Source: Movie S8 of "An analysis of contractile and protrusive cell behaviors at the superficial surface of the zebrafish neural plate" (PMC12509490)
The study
The authors film living zebrafish embryos at about 10 to 12 hours post-fertilization, in the future hindbrain, to study how cells at the surface of the neural plate behave while the plate converges on the midline and cells internalize to form the neural keel. The plate lies under a thin non-neural epithelium, the enveloping layer (EVL).

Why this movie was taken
To look at myosin II, a motor protein of the contractile machinery, inside surface cells. The embryo is transgenic Tg(actb1:myl12.1-GFP), with no mutation or treatment mentioned; the grey signal is GFP-tagged myosin light chain, reporting myosin II. Single panel, maximum confocal projection seen from the dorsal side, anterior at the top. The arrowhead marks the neural plate midline. The left side of the projection includes outlines of EVL cells as well as superficial plate cells; the right side shows neural plate cells only. Frames every 6 s, 67 frames (about 6.6 min at that interval). Scale bar 10 µm. The exact stage of this movie is not stated.

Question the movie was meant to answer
How is myosin II arranged in cells at the neural plate surface, how does this change over time, and does it differ between the midline and the regions beside it?

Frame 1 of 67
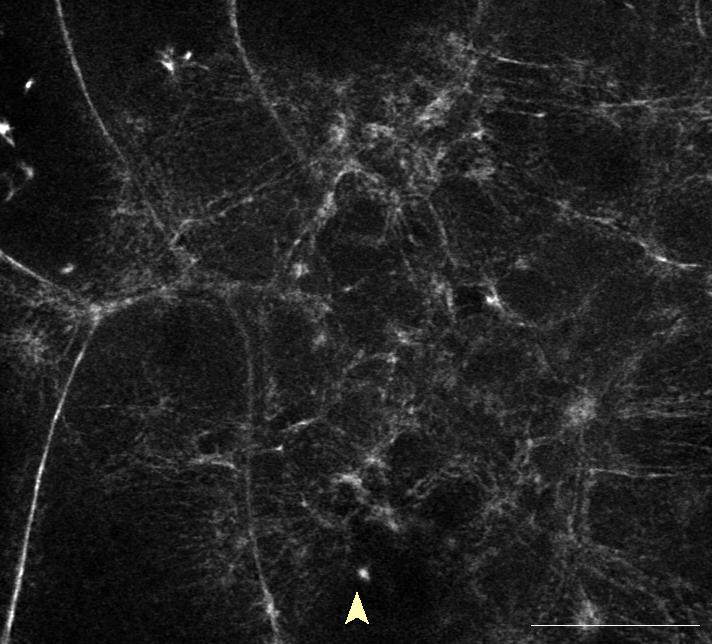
The superficial cells of the neural plate are drawing toward the midline and leaving the surface to build the solid neural keel, under a cover of flat EVL cells. Myosin II is a known driver of this: in earlier work medial cells lost about half their dorsal surface in an hour, and the myosin inhibitor blebbistatin blocked that constriction (PMC6372647). Its light chain joins heavy chains that assemble into bipolar filaments, which slide actin to shrink a cell's exposed surface, shorten junctions or tension cables. In other epithelia, myosin in the medial cortex often comes in pulses, while junctional myosin holds or ratchets the shape change. Filming every 6 s should reveal whether such pulses occur here, and whether midline cells differ from their neighbours.

At the start, myosin II is already organized differently from place to place. On the left, long, smooth, continuous lines meeting at vertices are probably EVL borders under tension, overlying the plate. Around the midline, myosin forms an irregular cortical mesh with dense patches, strongest in the anterior cluster, where one thick arc seems to edge a cell. To the right, where only plate cells are projected, long filaments run roughly mediolaterally, some in parallel arrays, and others converge on a bright focus. The mesh probably marks active contractile cortex and the aligned filaments tension-bearing bundles, but a single frame cannot show contraction.

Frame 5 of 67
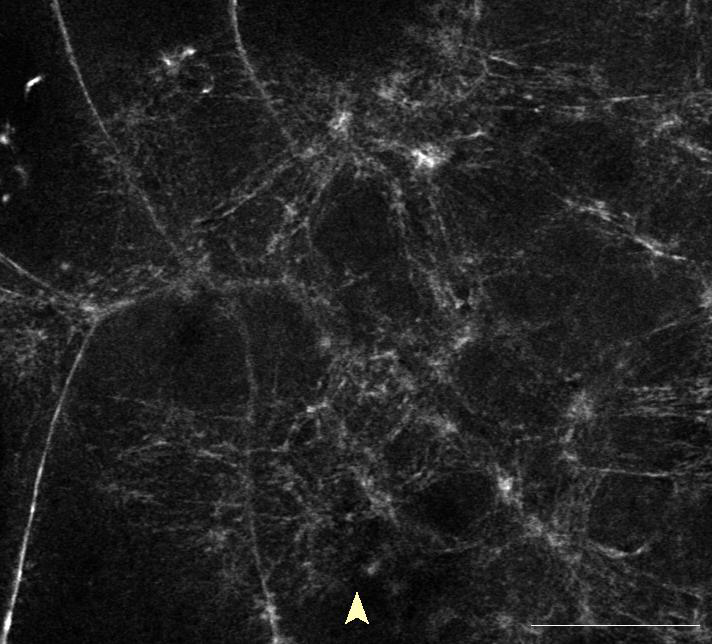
Myosin II in the plate cortex is being gathered and released within seconds, the first evidence here of pulse-like behaviour. In the anterior midline cluster, several loose patches give way over 24 s to a compact, bright focus, with filaments radiating from its edges. This probably reflects cortical actin being drawn inward as new myosin filaments assemble; flow and local recruitment cannot be separated here. Other patches run out of step: the focus lateral to the arc fades within about 12 s, while one brightens farther posterior, so each patch seems locally controlled.

Beside the condensing focus, the thick arc loosens into thinner strands, and the domain it encloses clears of mesh and looks wider. That cortex may be relaxing or stretched by its neighbours, but without a membrane marker I cannot say the cell surface grew. The EVL borders and most lateral mediolateral bundles persist, as expected of steadier, load-bearing structures.

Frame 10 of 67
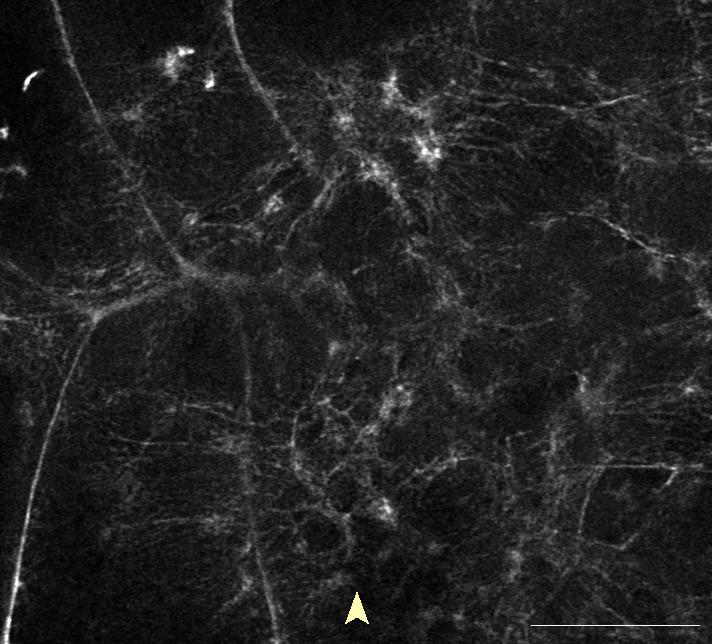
Myosin II keeps cycling between dispersed and condensed states in the midline cortex, with neighbouring patches at different phases. In the anterior cluster, loose mesh gathers into a bright, curved group of foci within about 12 s and starts to thin by the end of this 30 s interval, while the older focus beside it loosens but persists. The strands edging the clear domain shorten and thicken into a dense patch at its anterior end, so the loosening I described earlier was transient; local reassembly or pulling along the edge could explain this.

Farther posterior, fine midline mesh coarsens into cables around dark gaps, with foci at some junctions, probably as actomyosin bundles gather and open spaces between them. Just lateral to it, the bright patch and its diagonal band disperse.

EVL borders hold steady. Beside the midline, one long mediolateral filament persists while the parallel array near it thins, so these bundles also remodel and are not simply static cables.

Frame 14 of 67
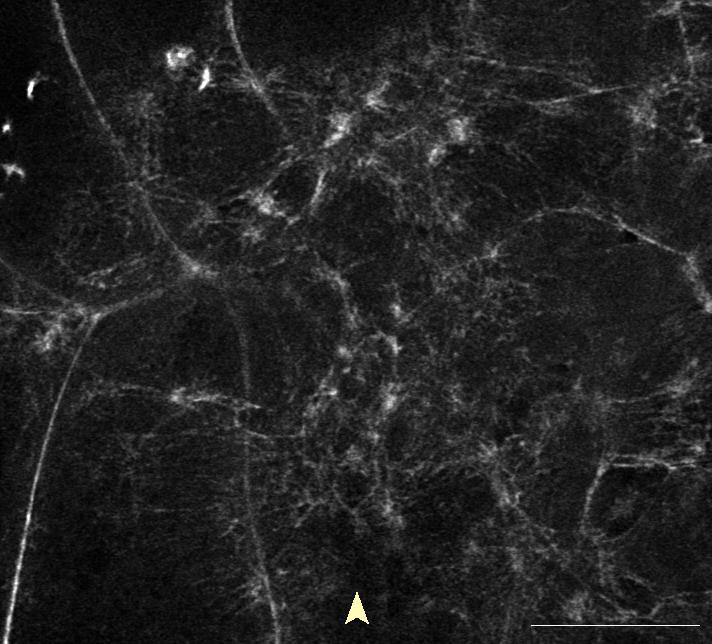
Myosin II foci in the midline cortex are switching over independently, and one site now appears to fire repeatedly. In the anterior cluster, the brightest focus lasts about 18 s, then breaks into two weaker patches, while the focus on its other side dims briefly and then condenses. Beside the clear domain, a small patch disperses within 12 s and a brighter one assembles almost in the same place by 24 s. This suggests local cycles of myosin activation and disassembly, although a different patch moving in could look similar.

Farther posterior, the cables around dark gaps dissolve into fine mesh and foci, so that network was transient too.

Lateral cells also remodel. On the far right, straight myosin cables outline a cell-sized polygon, and within it a strip of mesh condenses for about 18 s and then breaks up as darker pockets open beside it. That could be cortex assembling on a surface that is pulling away from its neighbour, though a change in depth could look similar. Elsewhere lateral myosin forms elongated structures: a mediolateral bundle beneath the left EVL condenses and brightens, and on the right a curved cable becomes continuous toward the midline, consistent with tension along a border. EVL borders remain largely steady.

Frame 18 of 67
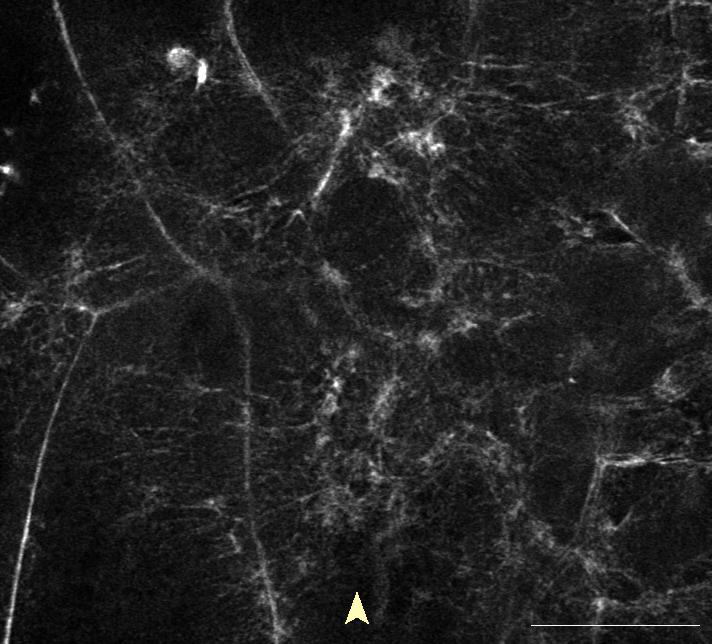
Myosin II in the anterior midline cortex completes another gather-and-release cycle while a neighbouring region organizes into a cable. The focus lateral to the clear domain compacts within about 6 s, shrinks to a point by 18 s and is nearly gone by 24 s, and the dark gap beside it narrows. That order fits a local contraction followed by filament disassembly, though without a membrane marker I cannot tell whether the cell surface shrank. Meanwhile, a patch and a short strand join into a straight, bright cable along the clear domain, probably actomyosin aligning under tension, perhaps at a cell border. Across the domain, two foci fade and a diffuse mesh nearby condenses into a new patch, as myosin also builds up in patches along the domain's edges.

In the polygonal cell on the far right, the mesh strip is gone within 6 to 12 s, leaving a dark, sharp-cornered pocket under a thickened mediolateral cable; the pocket then shrinks as mesh fills in from its medial side. A gap between cells that opens and closes would look like this. Other lateral bundles prove less durable than I suggested: the curved cable on the right frays and loses its midline end as a dark slit widens beside it, and the bundle beneath the left EVL disperses. The EVL borders still persist.

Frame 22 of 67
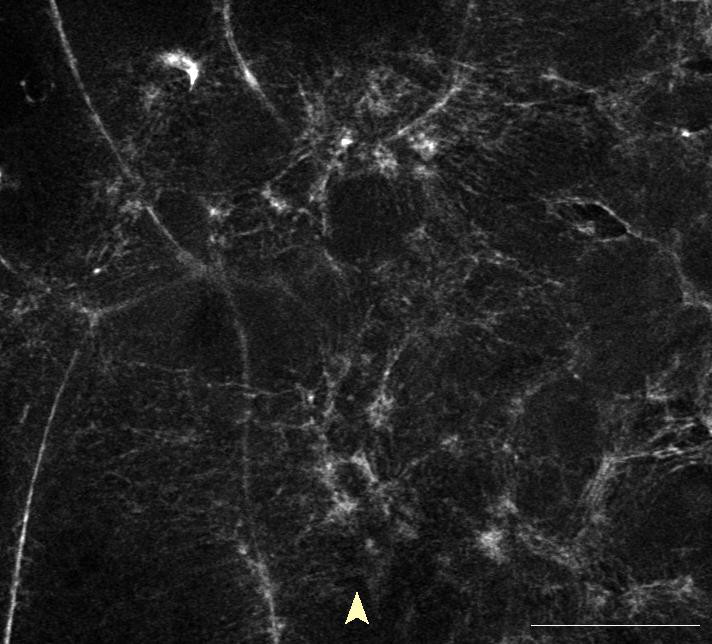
Myosin II in the anterior midline cortex is now dismantling the straight cable described last time. Over 24 s the cable thins and shortens, leaving a compact focus at its anterior end and wispy strands along the clear domain, so it was another transient assembly, either disassembling or recoiling. Across the cluster, a new cable extends anterolaterally from the bright focus and persists as that focus breaks up, perhaps as actomyosin aligns along a cell border. The clear domain becomes smaller and rounder as patches on its posterior side disperse and faint mesh fills in; cortex may be re-forming there, but surface shrinkage is unproven.

Farther posterior, diffuse midline mesh condenses within about 12 s into foci ringing a small dark gap. Lateral to it, an arc of mesh dissolves while a compact focus forms just posterior, so pulse-like gathering is not confined to the midline. On the right, the dark slit opens into a myosin-edged lens and a nearby cable splays into parallel strands. EVL borders persist.

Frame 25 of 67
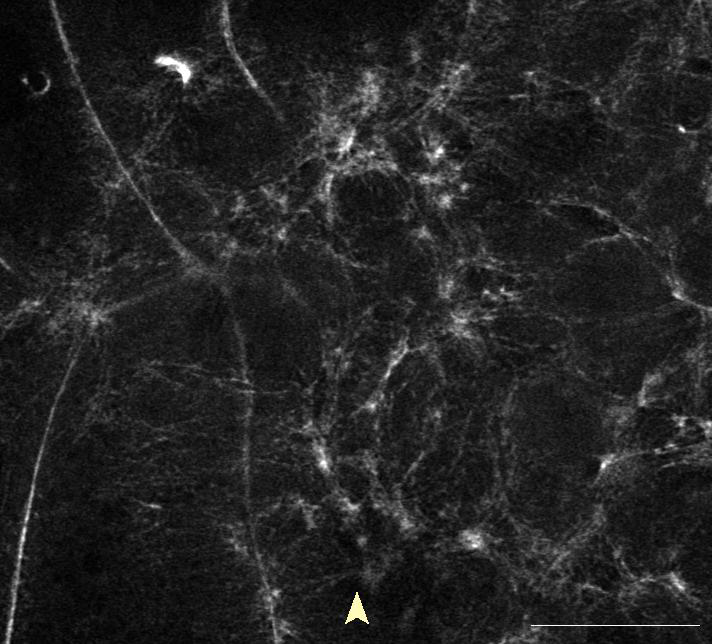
Myosin II at the anterior midline shifts from separate foci toward a rim around the clear domain. Over 18 s, patches on its anterior side merge into a nearly continuous arc with fine filaments pointing inward, joined to a strengthened strand on its left edge. This probably reflects filaments aligning along a cortical boundary, but whether that boundary is a cell junction is unclear. The anterolateral cable beside it holds for about 6 s and then frays, so it too was transient, and nearby foci scatter into smaller ones.

Pulses continue out of step: the focus lateral to the domain draws into a star, then loosens within 6 s, while diffuse mesh posterior to the domain, on its other side, condenses within about 12 s into two foci with radiating filaments. Farther posterior, the ring of foci breaks into separate strands, and a nearby patch gives way to a straight cable running roughly along the midline.

On the right, the lens narrows and a bundle loses its shaft, leaving a focus at its anterior end. EVL borders persist.

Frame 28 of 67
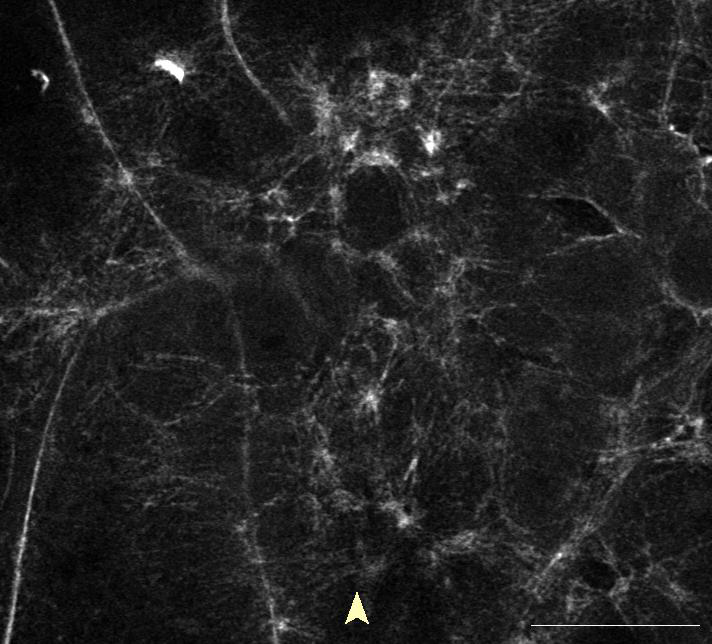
Myosin II at the anterior midline closes into a fuller ring around the clear domain. Over 18 s the anterior arc compacts into a bright cap, the inward-pointing filaments disappear, and patches and strands join along the posterior edge, leaving a sharply bounded oval almost free of myosin. As the ring fills in, the domain becomes slightly narrower across the mediolateral axis, from about 4.2 to 3.9 µm, continuing a narrowing from nearly 5 µm just before, while its length along the midline stays near 4.7 µm. That direction fits earlier work, in which medial cells constrict more mediolaterally than anteroposteriorly (PMC6372647), but a thicker rim encroaching on the clear area would also narrow it.

Lateral to it, one loose focus condenses within 12 s into a compact star while those just posterior fade. Farther posterior, the midline cable retracts toward its posterior end within about 12 s and leaves a star-shaped focus, consistent with contraction or with loss of filaments from one end.

Beside the midline on the right, diffuse mesh aligns into a long oblique bundle as a nearby focus disperses, and the lens reopens, so it fluctuates rather than steadily closing. A new focus also forms more anteriorly, again showing lateral cells can condense myosin. EVL borders persist.

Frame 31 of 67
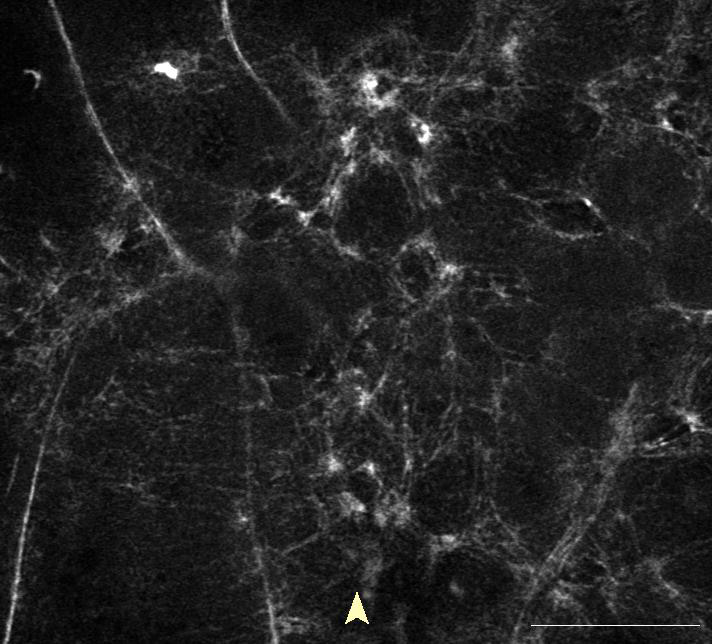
Myosin II at the anterior midline gives up the closed ring and rebuilds as cables and foci around a lengthening clear domain. The bright cap shrinks to a small focus within about 12 s and the rim thins on its right side. The left rim draws out into parallel strands, linked by 18 s to two foci that have compacted just lateral to it. The domain becomes pointed anteriorly and lengthens along the midline from about 4.6 to 5 µm, so its area recovers by roughly a tenth, but across its middle it stays near 4 µm wide. The ring's release therefore does not clearly undo the mediolateral narrowing. The weakened rim may be yielding to neighbouring tension, or myosin may simply be leaving the edge.

A smaller ring assembles just posterior within about 12 s, as strands curve around a dark gap and a focus brightens on its lateral side. Anteriorly, loose patches gather into a bright focus; farther posterior, the star loosens while several foci cluster around another gap.

On the right, the lens shortens and rounds, and the more anterior focus disperses. The long oblique bundle persists but separates into strands, again showing slower turnover than the midline foci. EVL borders hold.

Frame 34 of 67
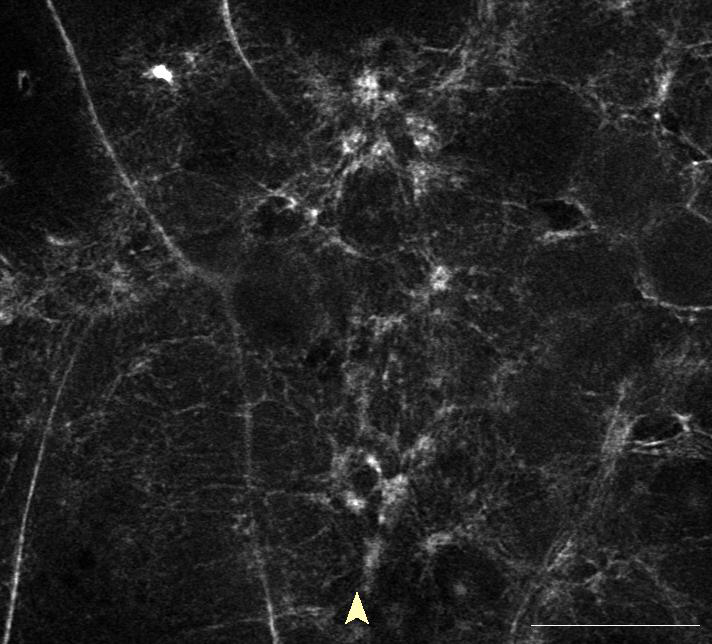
Myosin II at the posterior midline gathers around a small dark gap. Over 18 s its scattered foci resolve into a brighter, partial ring, and from about 12 s mesh on its lateral side aligns into an oblique band that joins it. The clear area beside this band fills with fine mesh. Local assembly plus inward pulling along the band could produce this, but the gap itself stays open, so it need not be a constricting cell surface.

The smaller ring behind the anterior clear domain does the reverse: its strands fade within about 12 s, leaving the lateral focus as a compact star, either because the ring collapsed into it or because the rest disassembled. In the anterior cluster, the bright foci loosen into grainy patches, a release phase, while the domain keeps its size as its left rim thins.

On the far right, a short cable extends into a smooth arc around a cell, probably its border. The oblique bundle thins, and beneath the left EVL a band disperses into mesh. The long EVL borders hold.

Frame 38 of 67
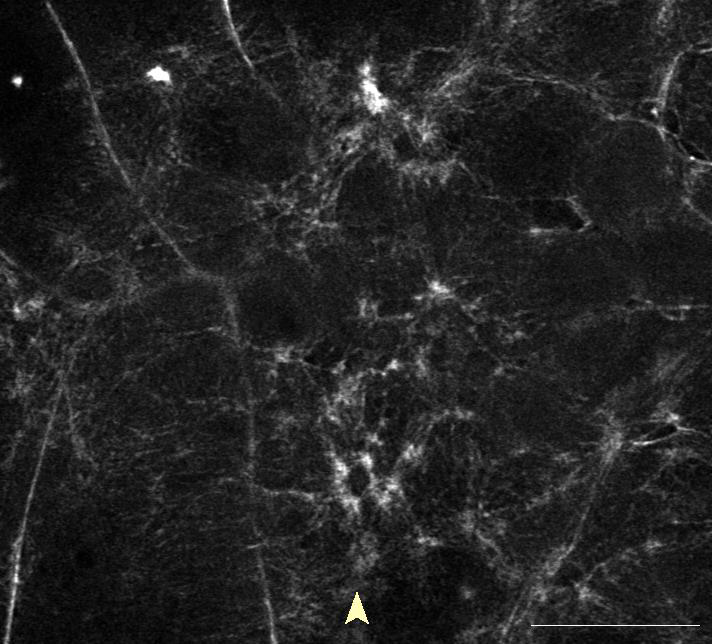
Myosin II at the posterior midline builds a thicker collar around the small dark gap. Over 24 s the gap narrows mediolaterally from about 2.2 to 1.5 µm as myosin brightens on both sides, most of it in the first 6 to 12 s, while its length along the midline changes less. Local contraction is possible, though the gap stays open, and a thicker collar also crowds it. Just anterior, diffuse mesh coarsens into a patch beside a clear area that opens by 12–18 s, then begins to refill. The oblique band grows into an arch around a neighbouring clear domain, probably as filaments align along its edge.

The star-shaped focus farther anterior compacts for about 18 s, drawing out a fine medial cable, then both weaken, another gather-and-release cycle. In the anterior cluster, one focus condenses into a bright, elongated mass while its neighbours loosen.

Lateral cells change too. Beside the anterior cluster on the right, a cell-sized domain about 7 µm across stays clear of mesh as strands curve around its anterior edge, probably along a cell border. The first lens stays open at that domain's posterior corner, while a second, more posterior myosin-edged lens narrows toward a slit, so these spaces change independently. The far-right arc mostly fades. EVL borders persist.

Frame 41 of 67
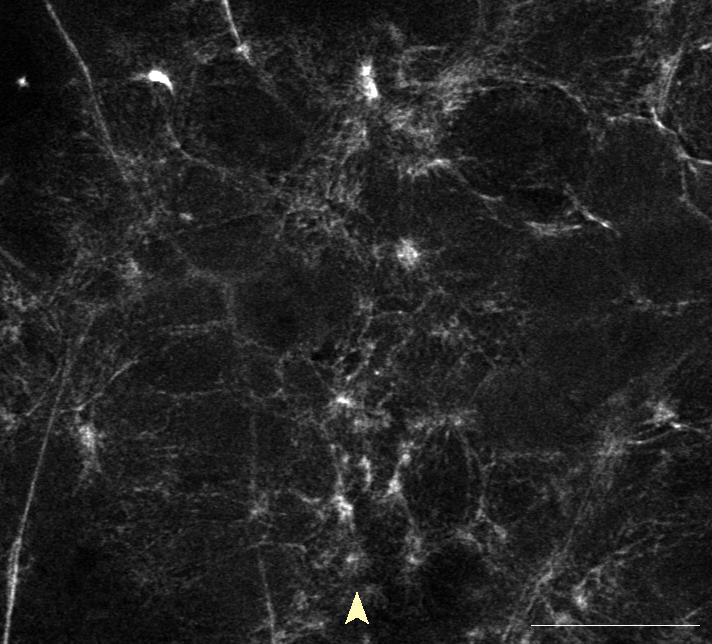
Myosin II at the posterior midline dismantles the collar without closing the gap. Within 6 s the collar thins to a rim; its left side then aligns into a cable along the midline with a focus at its posterior end, and by 18 s this fragments and the ring is open. The gap does not round up again: it stays about 1.3 µm across and lengthens along the midline from about 2.1 to 2.8 µm. The mediolateral narrowing therefore outlasts the collar for at least this interval, as expected if neighbouring cells keep crowding inward or other cables hold the shape. The neighbouring arch instead extends down its lateral side, outlining most of its clear domain, probably as filaments align along an edge.

Farther anterior, the star disperses while a faint patch just ahead condenses within about 12 s into a new focus, more like fresh local assembly than a moving focus. The anterior cluster's bright mass shortens as mesh spreads and blurs its clear domain.

Beneath the left EVL, loose strands gather into a compact lateral focus. Parts of the EVL borders fade together there as deeper outlines emerge, so a focal shift is likelier than junctional myosin loss.

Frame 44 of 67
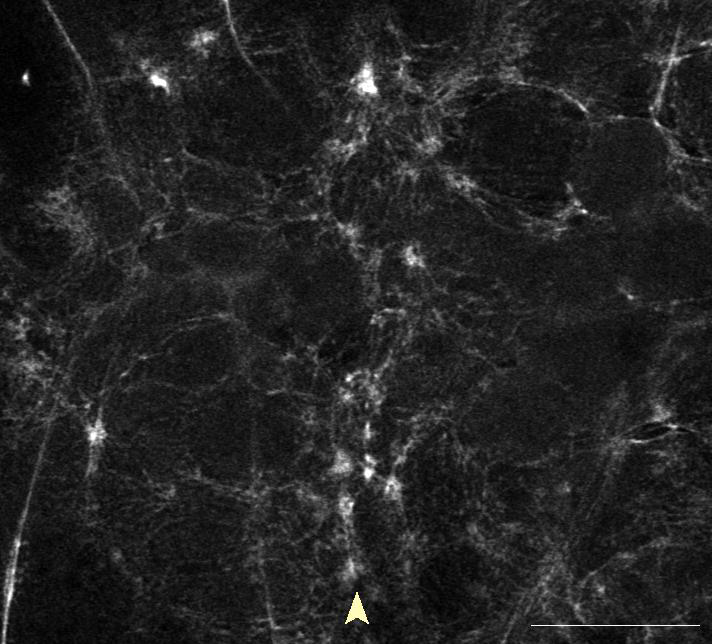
Myosin II at the posterior midline is reorganizing from an arch into a chain of foci. The arch loses its lateral side within about 12 s and frays into mesh, so it was no more durable than the collar. Meanwhile foci along the midline brighten and a loose group of small ones gathers just anterior to them. They could sit on cell borders or be neighbouring cortical patches.

Farther anterior, the newest focus stays compact for about 12 s, then shrinks and splits, while mesh posterior to it briefly gathers into an arc and disperses. In the anterior cluster, mesh breaks into separate patches; strands crossing the posterior part of the clear domain vanish as its edges sharpen, probably by realignment along a boundary.

On the right, the first lens is squeezed against the large clear domain and is almost gone by the end of the interval, as bright strands gather along its posterior edge. A gap drawn shut by myosin along its margin would look like this, though a focal shift may contribute. Beneath the left EVL, the lateral focus tightens and a looser patch appears more anteriorly, though overlying EVL could contribute. A thin mediolateral cable also links left lateral cells to a midline focus, perhaps carrying tension between them.

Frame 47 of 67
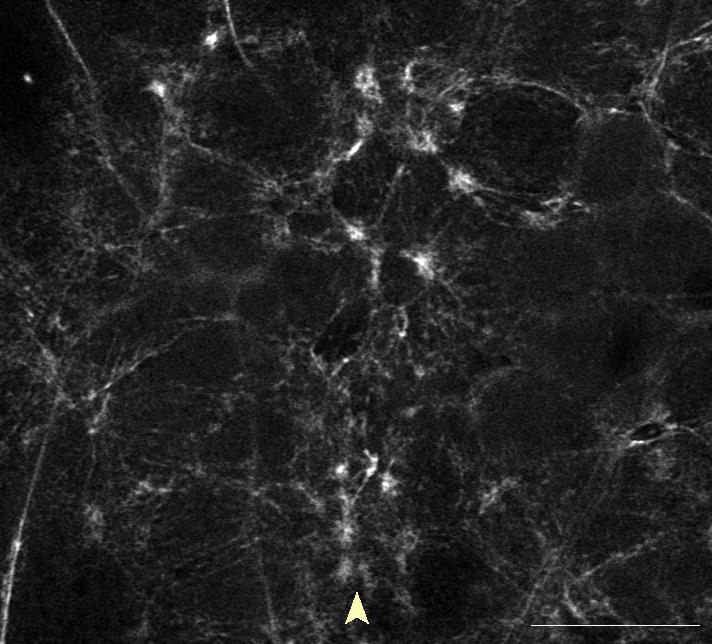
Myosin II near the anterior midline rebuilds a contractile focus where one was breaking up last time. The split remnant stays in place, elongates by 12 s and by 18 s is a bright star with filaments fanning posterolaterally. This supports repeated activation at one site, probably by new filament assembly plus inward pulling on surrounding cortex. Just posterior, a loop of myosin sharpens within 6 s, then collapses to a small remnant by 18 s, while the adjacent dark gap lengthens and gains a sharper edge; local contraction or filament loss could explain this.

In the anterior cluster, mesh along the left edge condenses within 12 s into a short, straight cable, and the area posterior to it clears around a fine filament. The posterior chain loses its anterior foci but keeps a tight trio.

On the left, the thin mediolateral link to the midline frays into fragments that can still be traced at the end of the interval, so any tension it carries is probably weakened rather than lost. The focus beneath the EVL unravels as a nearby cable strengthens, and the anterior patch compacts.

